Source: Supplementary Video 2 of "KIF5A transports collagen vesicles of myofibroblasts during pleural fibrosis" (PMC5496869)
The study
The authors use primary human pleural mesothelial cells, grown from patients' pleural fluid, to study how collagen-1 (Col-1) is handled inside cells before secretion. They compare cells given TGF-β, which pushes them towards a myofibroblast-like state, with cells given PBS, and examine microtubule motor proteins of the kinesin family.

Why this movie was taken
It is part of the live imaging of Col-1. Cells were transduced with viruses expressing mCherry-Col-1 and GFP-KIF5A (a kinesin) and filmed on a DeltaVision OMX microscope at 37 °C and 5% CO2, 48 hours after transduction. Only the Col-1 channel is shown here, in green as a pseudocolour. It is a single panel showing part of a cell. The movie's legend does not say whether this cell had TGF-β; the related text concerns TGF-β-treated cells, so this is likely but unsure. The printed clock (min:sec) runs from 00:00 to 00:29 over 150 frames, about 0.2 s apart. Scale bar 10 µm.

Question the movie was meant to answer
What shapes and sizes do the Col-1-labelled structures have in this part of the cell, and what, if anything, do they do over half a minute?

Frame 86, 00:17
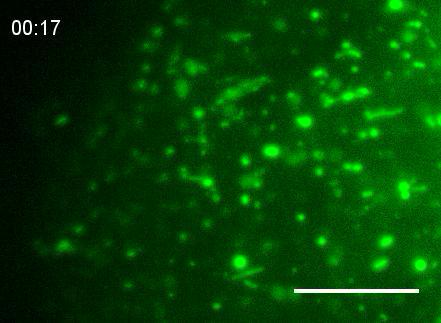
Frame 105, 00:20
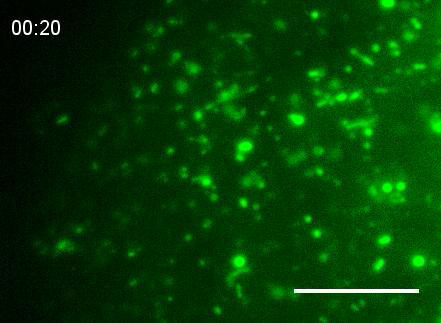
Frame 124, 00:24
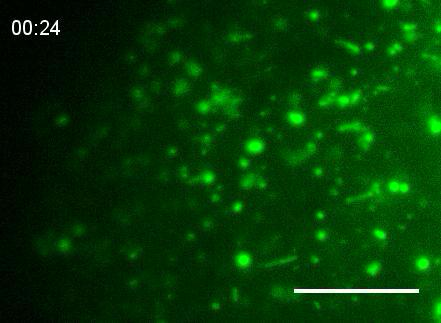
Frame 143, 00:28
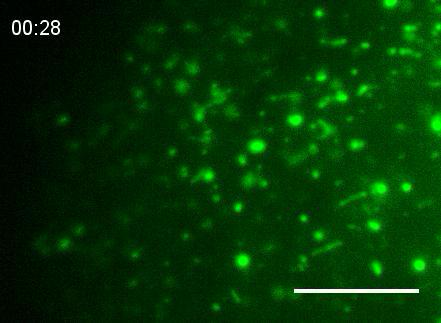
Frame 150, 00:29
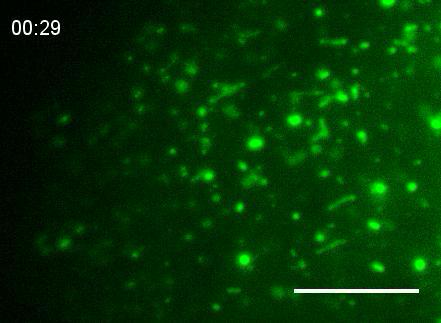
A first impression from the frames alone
A rod-shaped Col-1 carrier bends into a hook, straightens and then travels as one piece. Seen: the rod curves around frames 103-107, is straight and roughly 3 µm long by frames 111-115, and then slides inward while the round body and a shorter rod stay behind. Known: folded procollagen is a stiff rod of about 300 nm, so this object is about ten times longer than one molecule and more flexible than a rigid collagen bundle would suggest. Inference: it is probably a flexible membrane tubule, perhaps holding many short procollagens along its length, and it may be bent by a motor pulling on one end or by a temporary tether. The background describes mixed carriers but does not predict flexible, self-contained tubules that recover their shape. The alternative is that the hook is two rods overlapping, since the short rod lies close by.

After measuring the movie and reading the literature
A collagen-labelled rod bends, straightens and moves on
In one living human pleural cell, one rod of fluorescent collagen about 2.2-2.9 µm long bends strongly for about two seconds, straightens again without breaking, and then travels towards the brighter part of the cell, though the deepest part of the apparent hook includes a second short rod lying against it.

The membrane, motor, microtubules and depth of this rod cannot be tested, because the movie shows one channel in one plane. What can be tested is whether a single rod bends and recovers. It does, in one rod, one event, one cell; I did not count how many rods stay straight.

A long rod lies beneath a bright round body with a short rod close by. Fitted together, the long rod is straight at frames 86-90 (about 2.25 µm), bent 53-65° at 98-103 while the short rod is still nearly a micrometre away, and bent roughly 100-125° at 104-106. A curved rod fits better than a straight one in 11 of 11 frames from 98 to 108. Synthetic straight rods placed beside the same body never gave such a margin, while synthetic bent rods did in 5 of 6 trials. The same control showed that fitted angles alone can be false, so I rely on the margin. At 106-109 the short rod meets the bent end, and the deep hook seen by eye is partly that second rod.

The rod then straightens, indistinguishable from straight by frame 117, and moves about 2.5 µm at about 0.9 µm/s towards the brighter side, leaving the body and short rod behind. Summed signal shows no lost piece, but it dips at frame 104, and apparent length grows from 2.2 to 2.4-2.9 µm; masking by the body or tilt is likely, real extension is not excluded. A second arching at 129-131 was seen only by eye.

In the only other movie one rod also curves, in 5 usable fits of 10, with weak KIF5A signal. It does not recover or travel.

A flexible membrane tubule filled with labelled collagen is the best reading. ER tubules bend over 3-5 µm, so such bending is ordinary. A pull from a motor or tether is inference. A flexible fibre, or a lysosomal tubule, remains possible. Against a normal carrier, fixed endogenous collagen appears as puncta in Fig. 2E,G, so tagging or overexpression may contribute.

The authors report 'movement of large structure containing filamentous Col-1' and infer fibres formed in sacs; no text or opened figure describes bending or recovery. The nearest paper opened, on procollagen X, already shows tubular collagen carriers, and a type I collagen study shows spherical ones at similar speed. What remains new is one measured bend-and-recover episode: a new case of a known kind.

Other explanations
1. Hook is two rods touching: true in part at 106-109; rejected as the whole explanation by frames 98-103. No true bend at all (two unseen joined segments, or tilt): about 10%.
2. Flexible pre-formed collagen fibre in a sac, the authors' view: filamentous label fits; no surrounding sac is visible and the rod moves apart from the body. Not excluded, about 20%.
3. Lysosomal, endosomal or ER tubule holding tag or degraded Col-1, perhaps from overexpression: cannot be separated from a secretory carrier within the tubule reading. Lamp1-positive Dendra2-collagen carriers are known, and fixed endogenous Col-1 looks punctate.
4. Mitochondrion or rod-shaped bacterium: about 5%; the signal is the Col-1 tag (inference).
5. Extracellular fibre moved by flow: about 10%; secreted collagen lies outside these cells in Supplementary Fig. S1 and deposited fibrils flex and kink, but neighbours do not drift with this rod. Depth was not tested.
6. Imaging artefact: repeated frames, drift and modelled glare rejected.

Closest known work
Nearest: PMC11930776 (opened, passages): live GFP-procollagen X in vesicular and tubular ER-to-Golgi carriers (tubular in 17.7% of cells with mScarlet-RAB1B). Same: collagen-filled moving tubules. Different: collagen type and stage; no bending in the passages read. It cites Hirata 2022 for procollagen III (PMC9250382 not available).
PMC12012225 (opened, passages): live type I collagen carriers, spherical 0.47-0.53 µm, about 0.8 µm/s, mainly outward and some inward; only deposited fibrils kink or straighten.
PMC10511052 (opened, passages): procollagen IV; cites Bonfanti 1998 and Mironov 2003 for possible tubules with procollagen I.
PMC12595305, PMC8860094, PMC3458846, opened in passages: collagen trafficking, no bending tubule found.
PMC5705721 and PMC10008531, opened in passages: flexible ER tubules and bent mitochondria. PMC10662051: abstract opening only.
Left as new: one measured bend-and-recover episode of a moving type I collagen rod.

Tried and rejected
First fit let the long rod run into the short rod at 107-109, inflating the bend to 111-134°; the constrained fit gives about 31-49°. A larger fit gave no output. Frames 105, 112, 117 and 121 fitted badly and were refitted: 105, 112 and 117 recovered, 121 still gives a meaningless -61° with sagitta 0.06 µm. At 101, 104 and 106 the short rod was sometimes fitted too long (1.35-1.51 µm), so gaps there are less sure. Search for other isolated rods: crops not informative. A rod near the right edge looks curved at frame 136 by eye only. 'Inward' assumes the brighter right side is the interior.

